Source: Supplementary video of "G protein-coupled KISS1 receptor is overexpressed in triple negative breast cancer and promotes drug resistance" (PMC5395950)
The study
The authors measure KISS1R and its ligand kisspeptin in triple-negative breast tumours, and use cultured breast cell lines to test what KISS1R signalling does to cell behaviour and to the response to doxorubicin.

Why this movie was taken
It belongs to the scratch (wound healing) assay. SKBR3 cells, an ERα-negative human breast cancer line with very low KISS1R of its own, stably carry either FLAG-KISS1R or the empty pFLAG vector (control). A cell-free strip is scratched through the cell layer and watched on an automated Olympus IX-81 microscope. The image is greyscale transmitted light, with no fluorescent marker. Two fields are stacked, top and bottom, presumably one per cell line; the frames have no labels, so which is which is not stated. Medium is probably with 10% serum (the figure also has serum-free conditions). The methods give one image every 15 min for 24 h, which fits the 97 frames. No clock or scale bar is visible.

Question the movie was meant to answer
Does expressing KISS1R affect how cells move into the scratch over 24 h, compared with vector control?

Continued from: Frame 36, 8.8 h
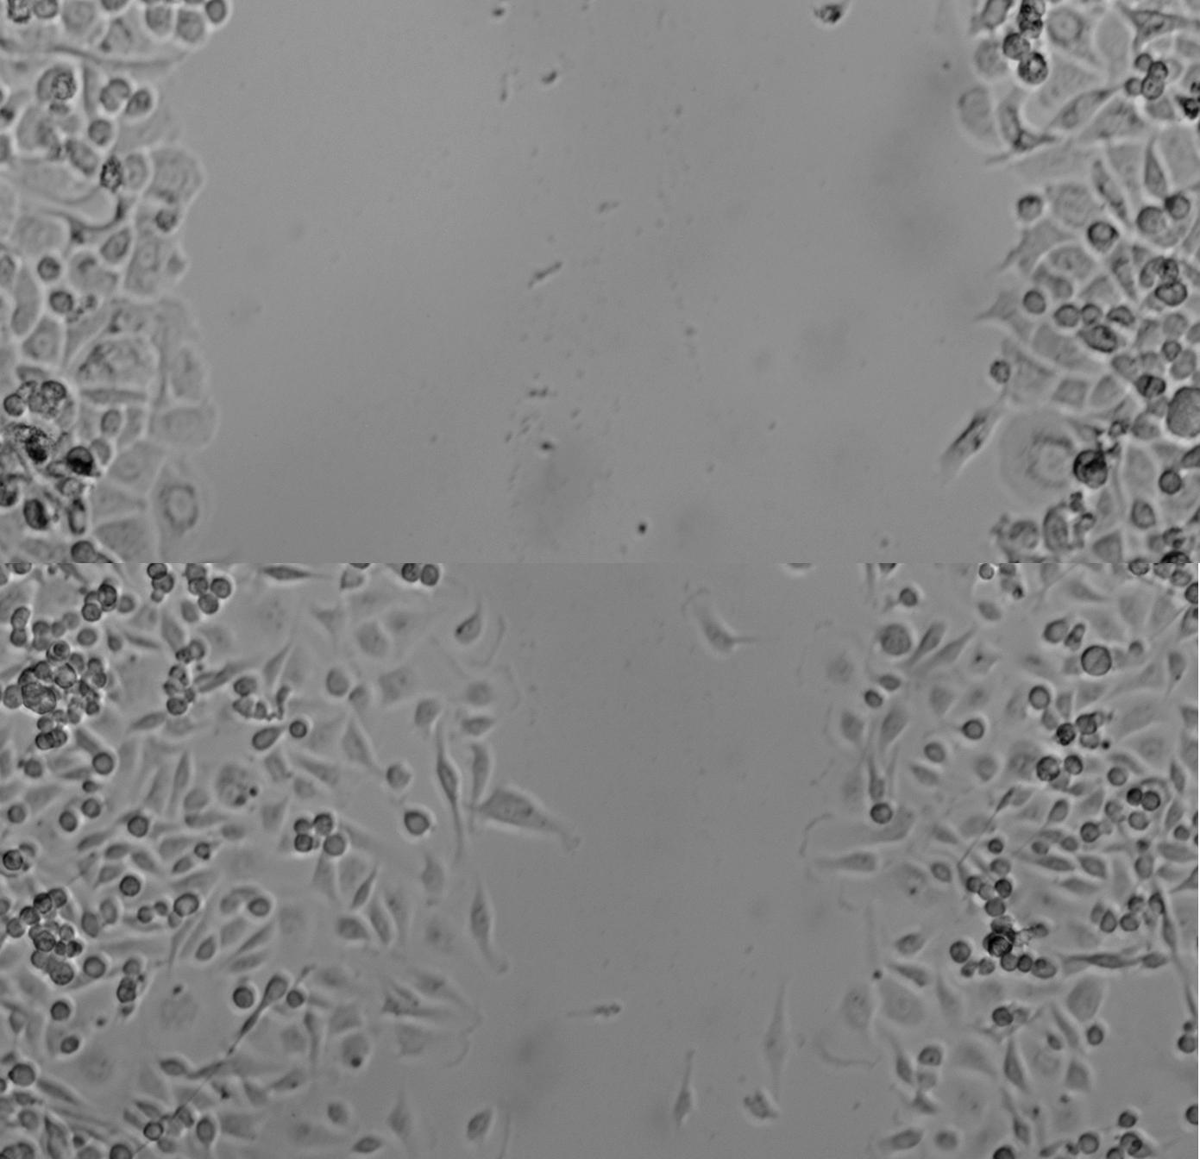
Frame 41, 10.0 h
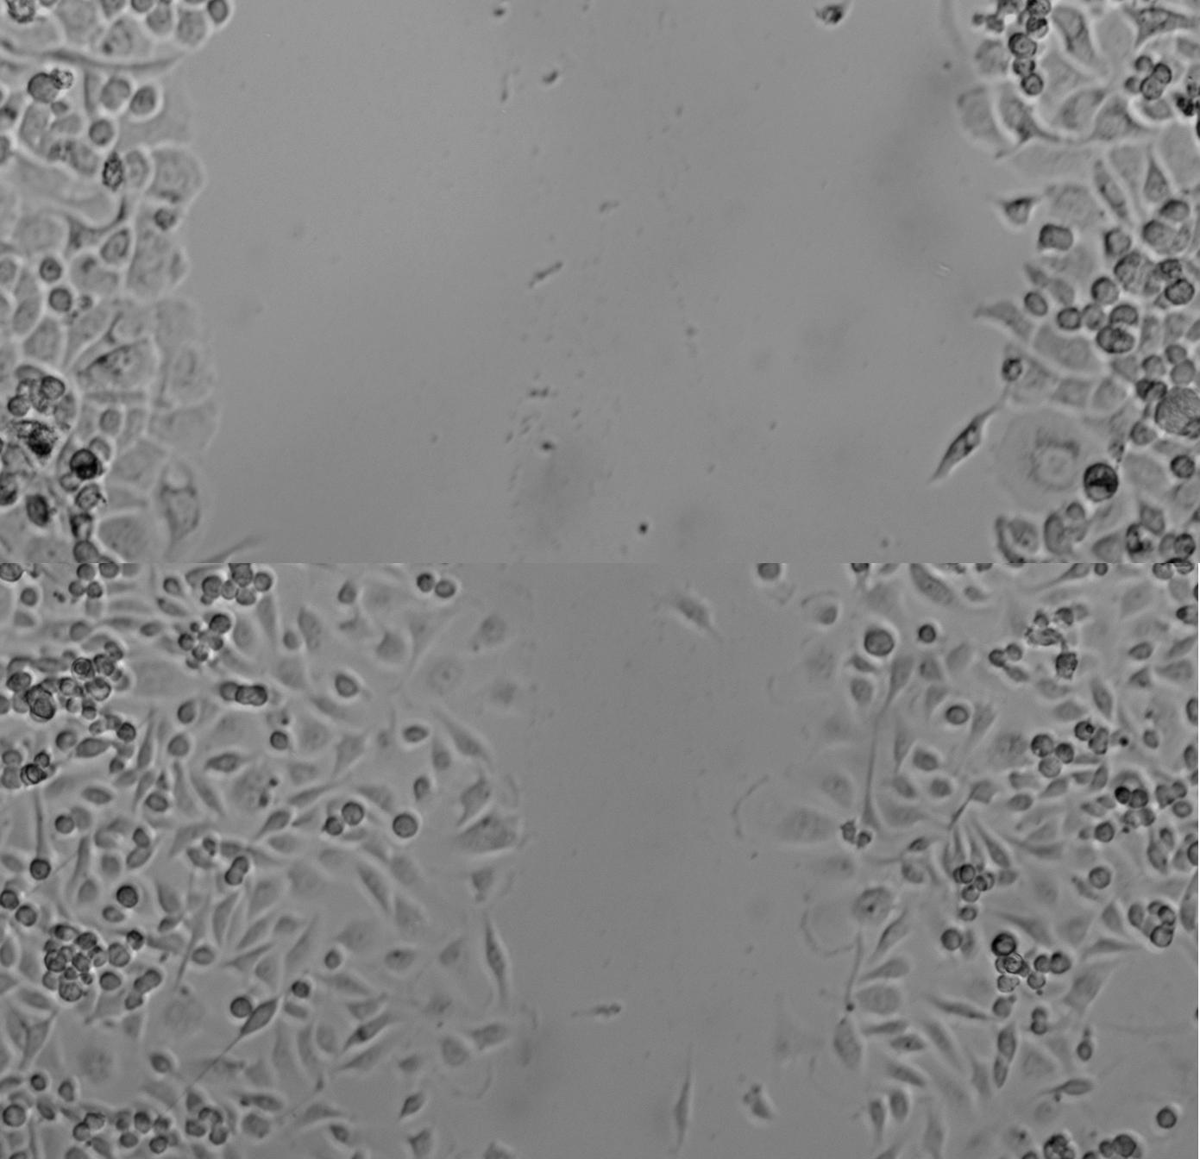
The lower line swaps leaders: the left front cell pulls back while a right-margin cell takes the lead. The left leader's pointed protrusion lasts until about 9.0 h, then collapses into a short fan as the body slips back toward its neighbours. Front adhesions probably failed under myosin tension, so my view that contraction was still pulling its body up did not hold. Neighbouring cells spread flat lamellae, leaving a more even left front.

Opposite, a crescent lamella already open at 8.8 h pushes out steadily throughout and the cell body follows nearly as far, consistent with actin-driven protrusion gripping well. The isolated cell also crosses farther, but a spindle below it barely shifts. Closure therefore averages many unequal, reversible crawlers rather than relying on fixed leaders.

The upper margins hold. Their right-hand spindle lengthens slightly but keeps a thin tether to the edge, while a spiky edge cell above it appears to withdraw and round up. This fits limited release from neighbours and short-lived traction.

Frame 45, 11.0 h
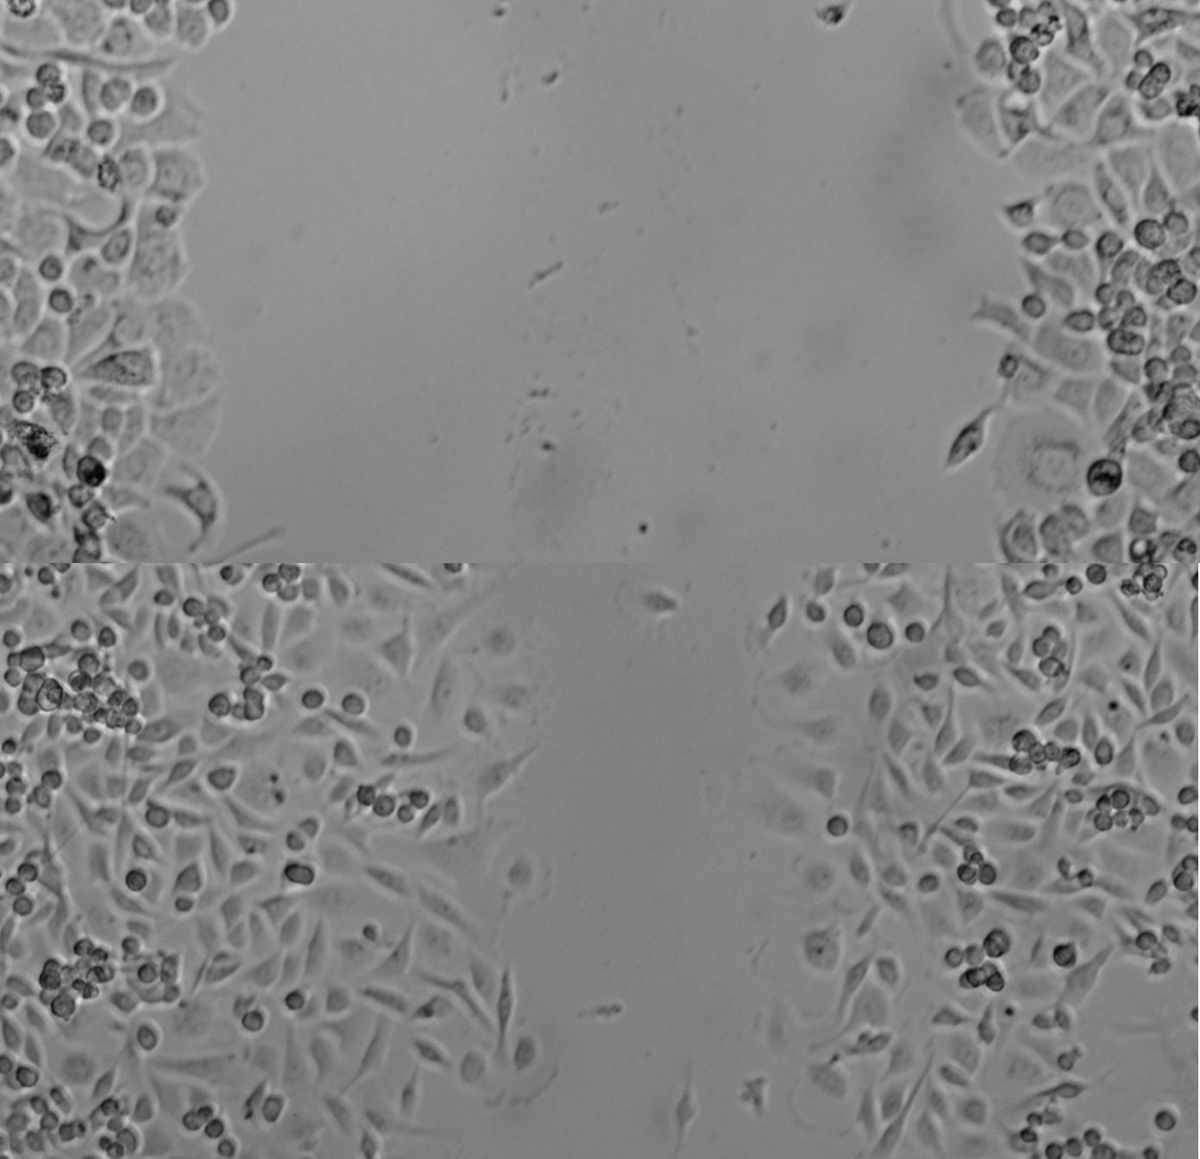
The lower line renews its front by recruiting new leaders, so the left margin recovers from its earlier retraction. A left-edge cell, compact by 10.8 h, now carries a crescent lamella and drags a thin tail. Farther down, another advances behind a curved lamella, consistent with fresh Rac-driven fronts. The right-hand leader gains more modestly. The isolated cell still crosses, but loses its long tail and becomes a compact oval, probably through rear release and contraction. Another right-side cell, rounded at 10.0 h, becomes a spindle by 10.5 h, again showing that rounding can be reversible.

Behind the left front, a large round cell is replaced by several smaller, irregular ones by 10.2 h. That suggests division, though crawling neighbours could confuse it, and it lies too far back to explain the advance.

In the upper line, one lower-left edge cell forms a crescent front and moves slightly outward, while the right-hand spindle shortens back toward its sheet. The line can polarise, but its margin as a whole still holds.

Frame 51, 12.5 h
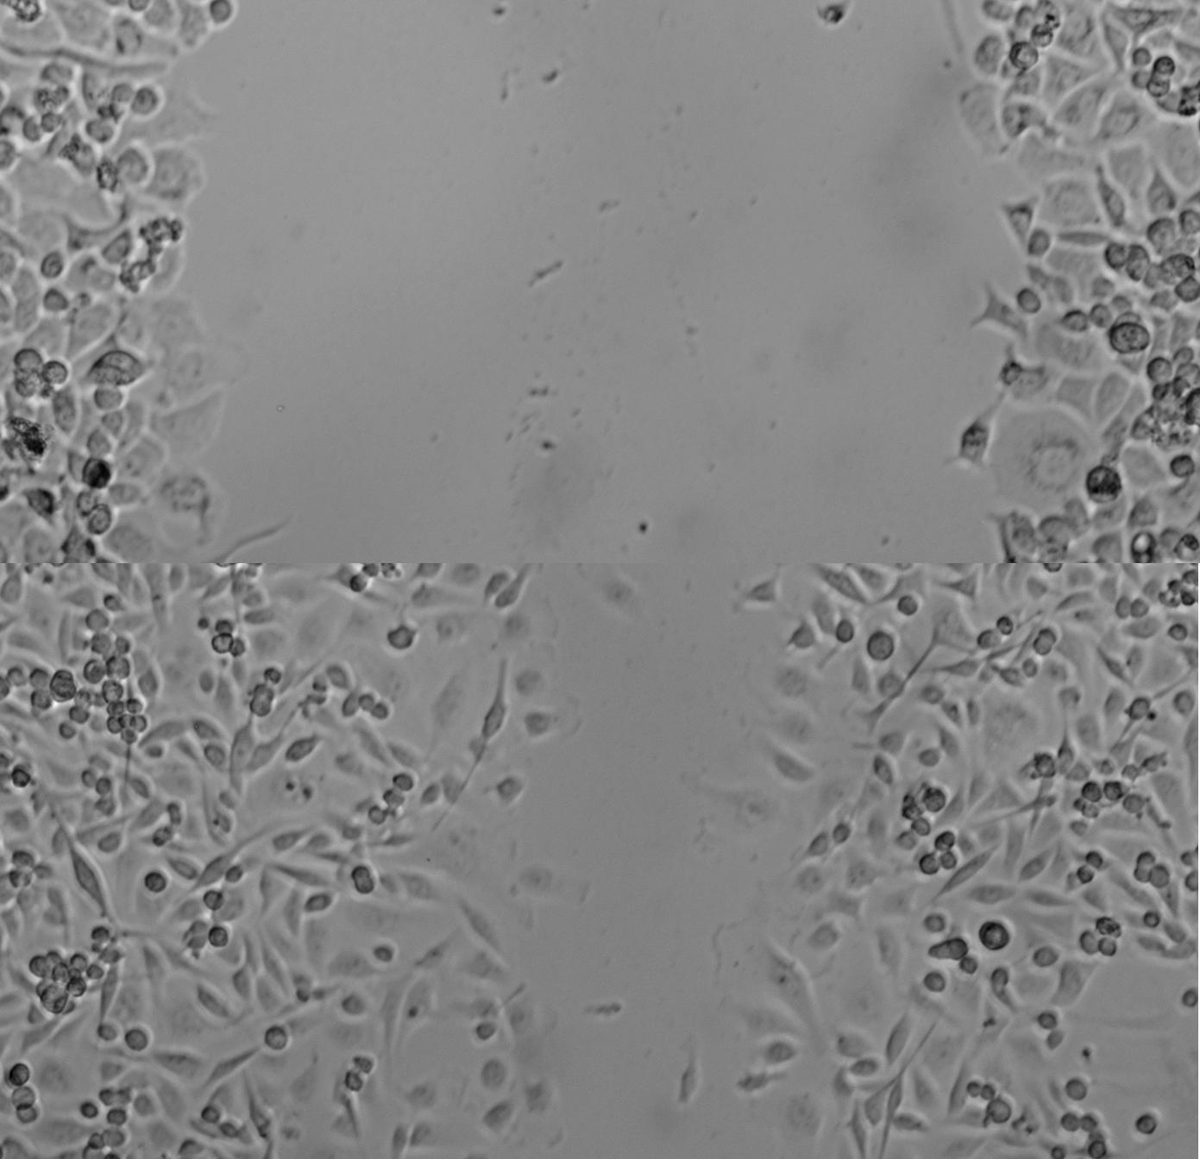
The lower line closes its gap at a steady pace as new leaders keep forming on both margins. On the right, the leader extends a pointed front by about 11.8 h, and its body then follows. Farther down, a flat cell that had held a fading lamella renews it as a broad, clear front and stretches a long rear by 12.5 h, probably through restored Rac-driven polarity and myosin-powered rear traction. The isolated cell nears the left margin, where neighbours also edge forward behind fans. Motility remains unevenly directed: a pointed left-edge cell stretches into a long-tailed spindle by 11.8 h and slides along the margin, while a spread cell behind it rounds up and stays round, from mitotic entry or lost adhesion.

In the upper line, the lower-left crescent cell flattens and draws back, so its earlier outward move was transient. A flat left-edge cell rounds by about 11.8 h and becomes two granular, blebby bodies by 12.5 h. The same appearance marked the daughters at 5.5 h, so division is the likelier reading, with apoptosis possible until they respread. Neither event moves the margin.

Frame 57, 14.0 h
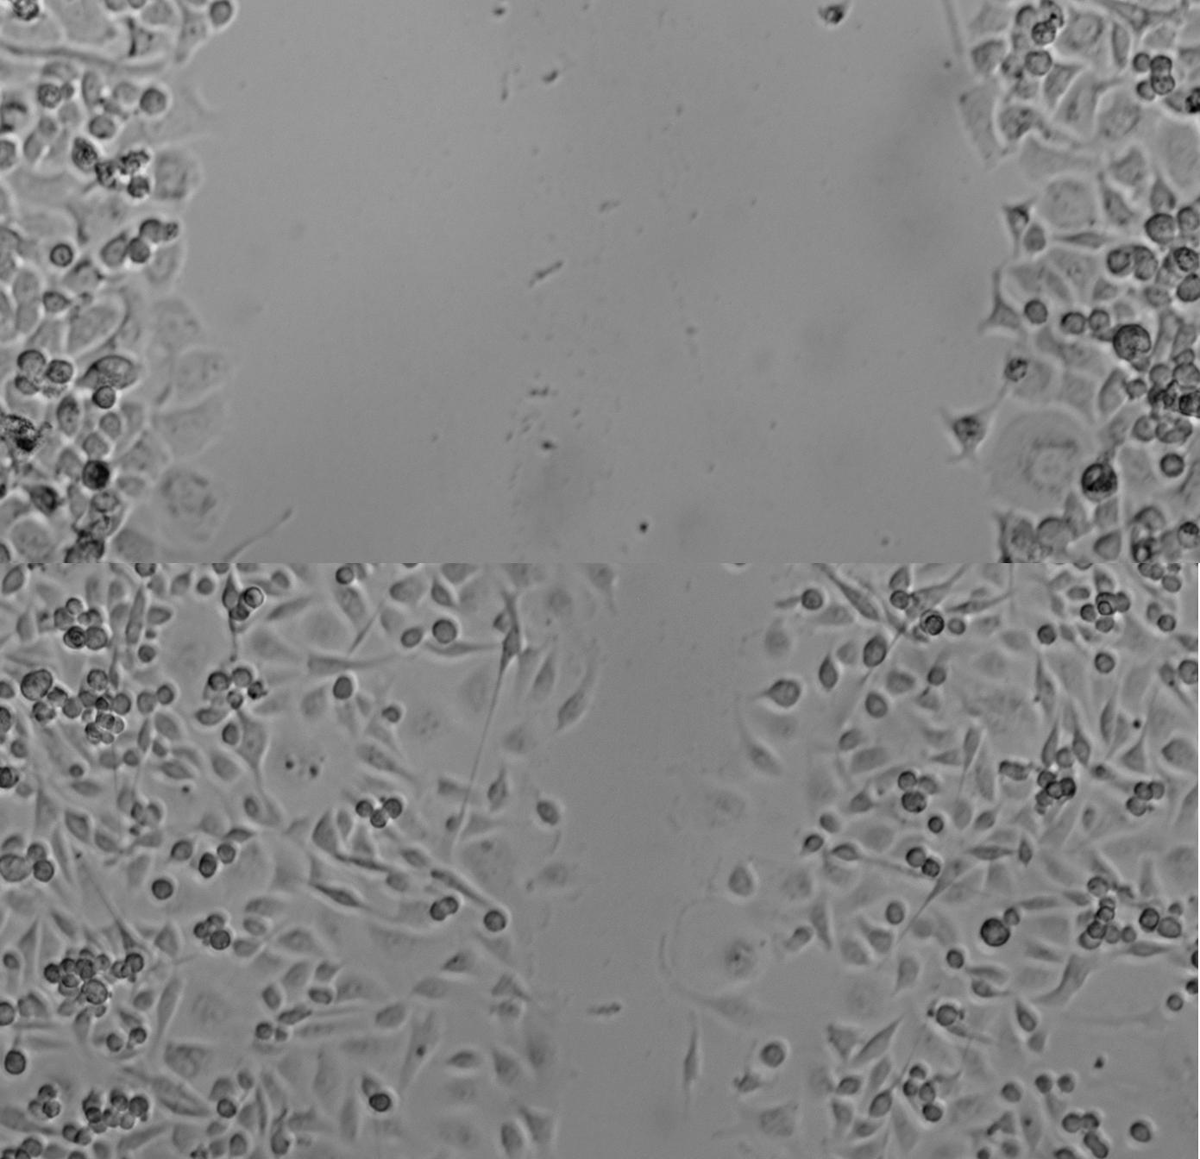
The lower line keeps closing its gap from both sides, with one right-margin crawler standing out. The cell that renewed its front there pushes its lamella out into a huge crescent and its nucleus follows nearly as far, so Rac-driven protrusion and body traction are probably well coupled. The leader above it barely extends its front while its body catches up, as expected if contraction lags protrusion. On the left margin one cell crawls out behind a fan by about two cell widths. A spindle behind it slides along the edge, its rear tip almost fixed, stretching a very long tail; slow adhesion release probably limits it. An elongated cell just below rounds up by 13.0 h and stays round, from mitotic entry or lost adhesion. Farther back, a round cell turns blebby and ends as two small bodies, so division and death remain possible.

The upper margins still hold. The two blebby bodies at its left edge smooth into two round cells by about 13.2 h, which marks them as daughters, though they have not respread. Just above, another cell rounds by 12.8 h and splits into blebbing bodies by 14.0 h. The tethered right cell creeps out slightly, sprouting several spikes, without freeing itself.

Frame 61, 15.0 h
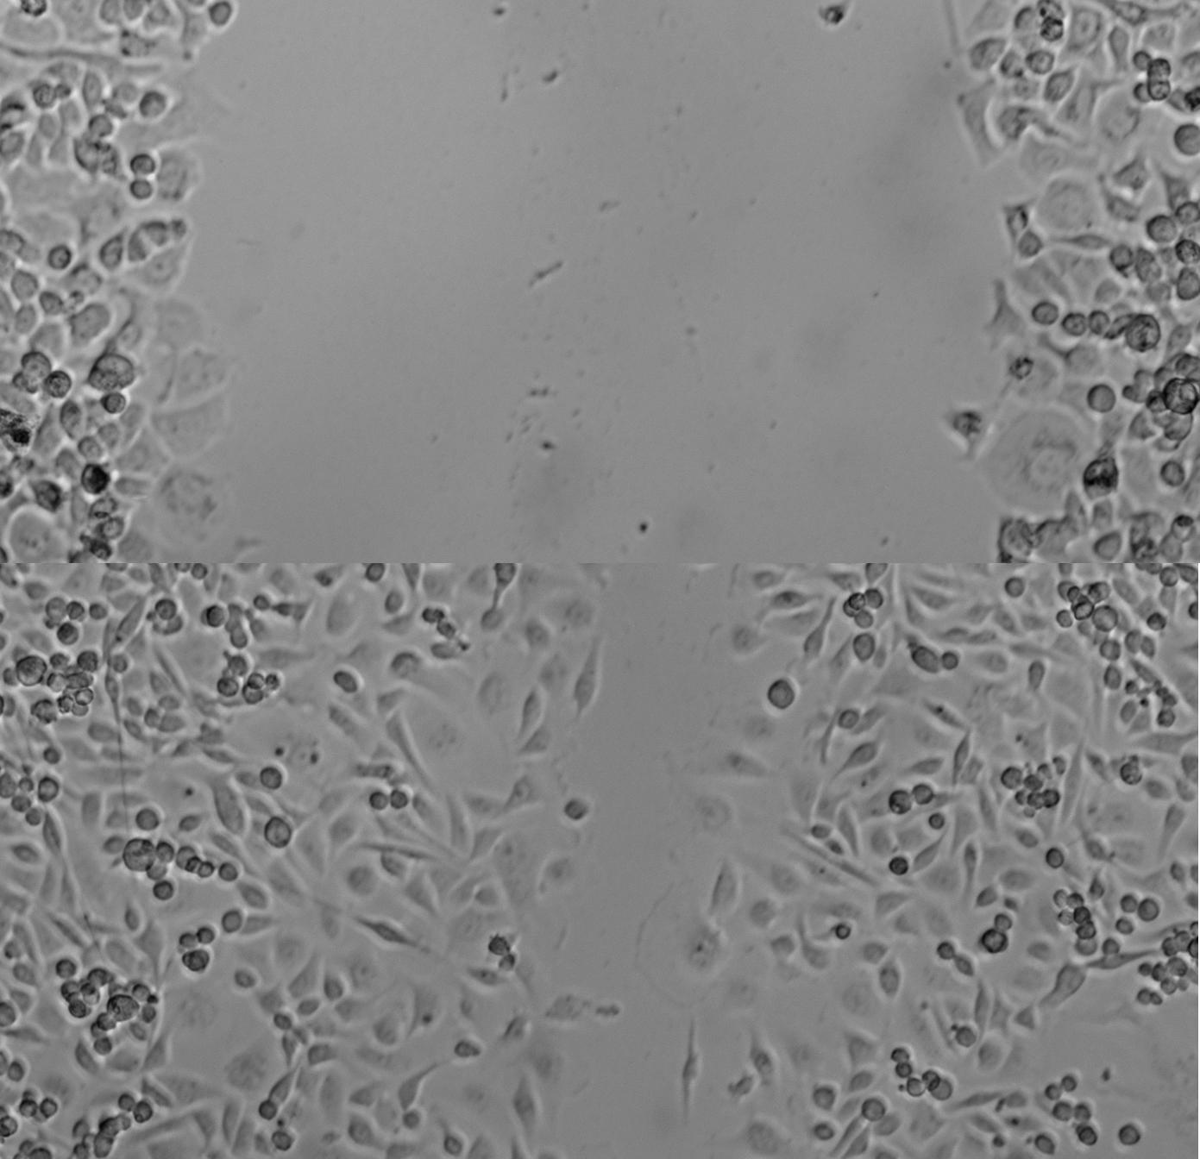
The lower line keeps closing its gap, and crawling now alternates with detachment, rounding and division. The long-tailed spindle on the left margin shows a delayed rear release: its body moves along the edge while the tail stays stretched until 14.5 h, then the tail shortens sharply by 14.8 h. Its rear adhesions probably failed under myosin tension. On the right, the giant crescent cell's nucleus gains more ground than its front, so traction is still delivering the body behind a slowing lamella. A left-side cell also occupies space farther ahead, by 14.8 h.

The left-edge cell that rounded by 13.0 h becomes two bodies by 14.5 h, favouring mitosis, although one later looks irregular. Behind the front, a spindle rounds within about half an hour. Another cell, a smooth ball until 14.0 h, splits by 14.2 h into bodies that bleb through 14.8 h and look smoother by 15.0 h. That resembles the blebbing daughters in the upper line, so division is likelier than death.

The upper margins hold, and the latest pair of daughters there is smooth and round by 14.5 h. A long, thin protrusion from the lower-left edge withdraws without pulling its cell forward, again indicating short-lived grip.

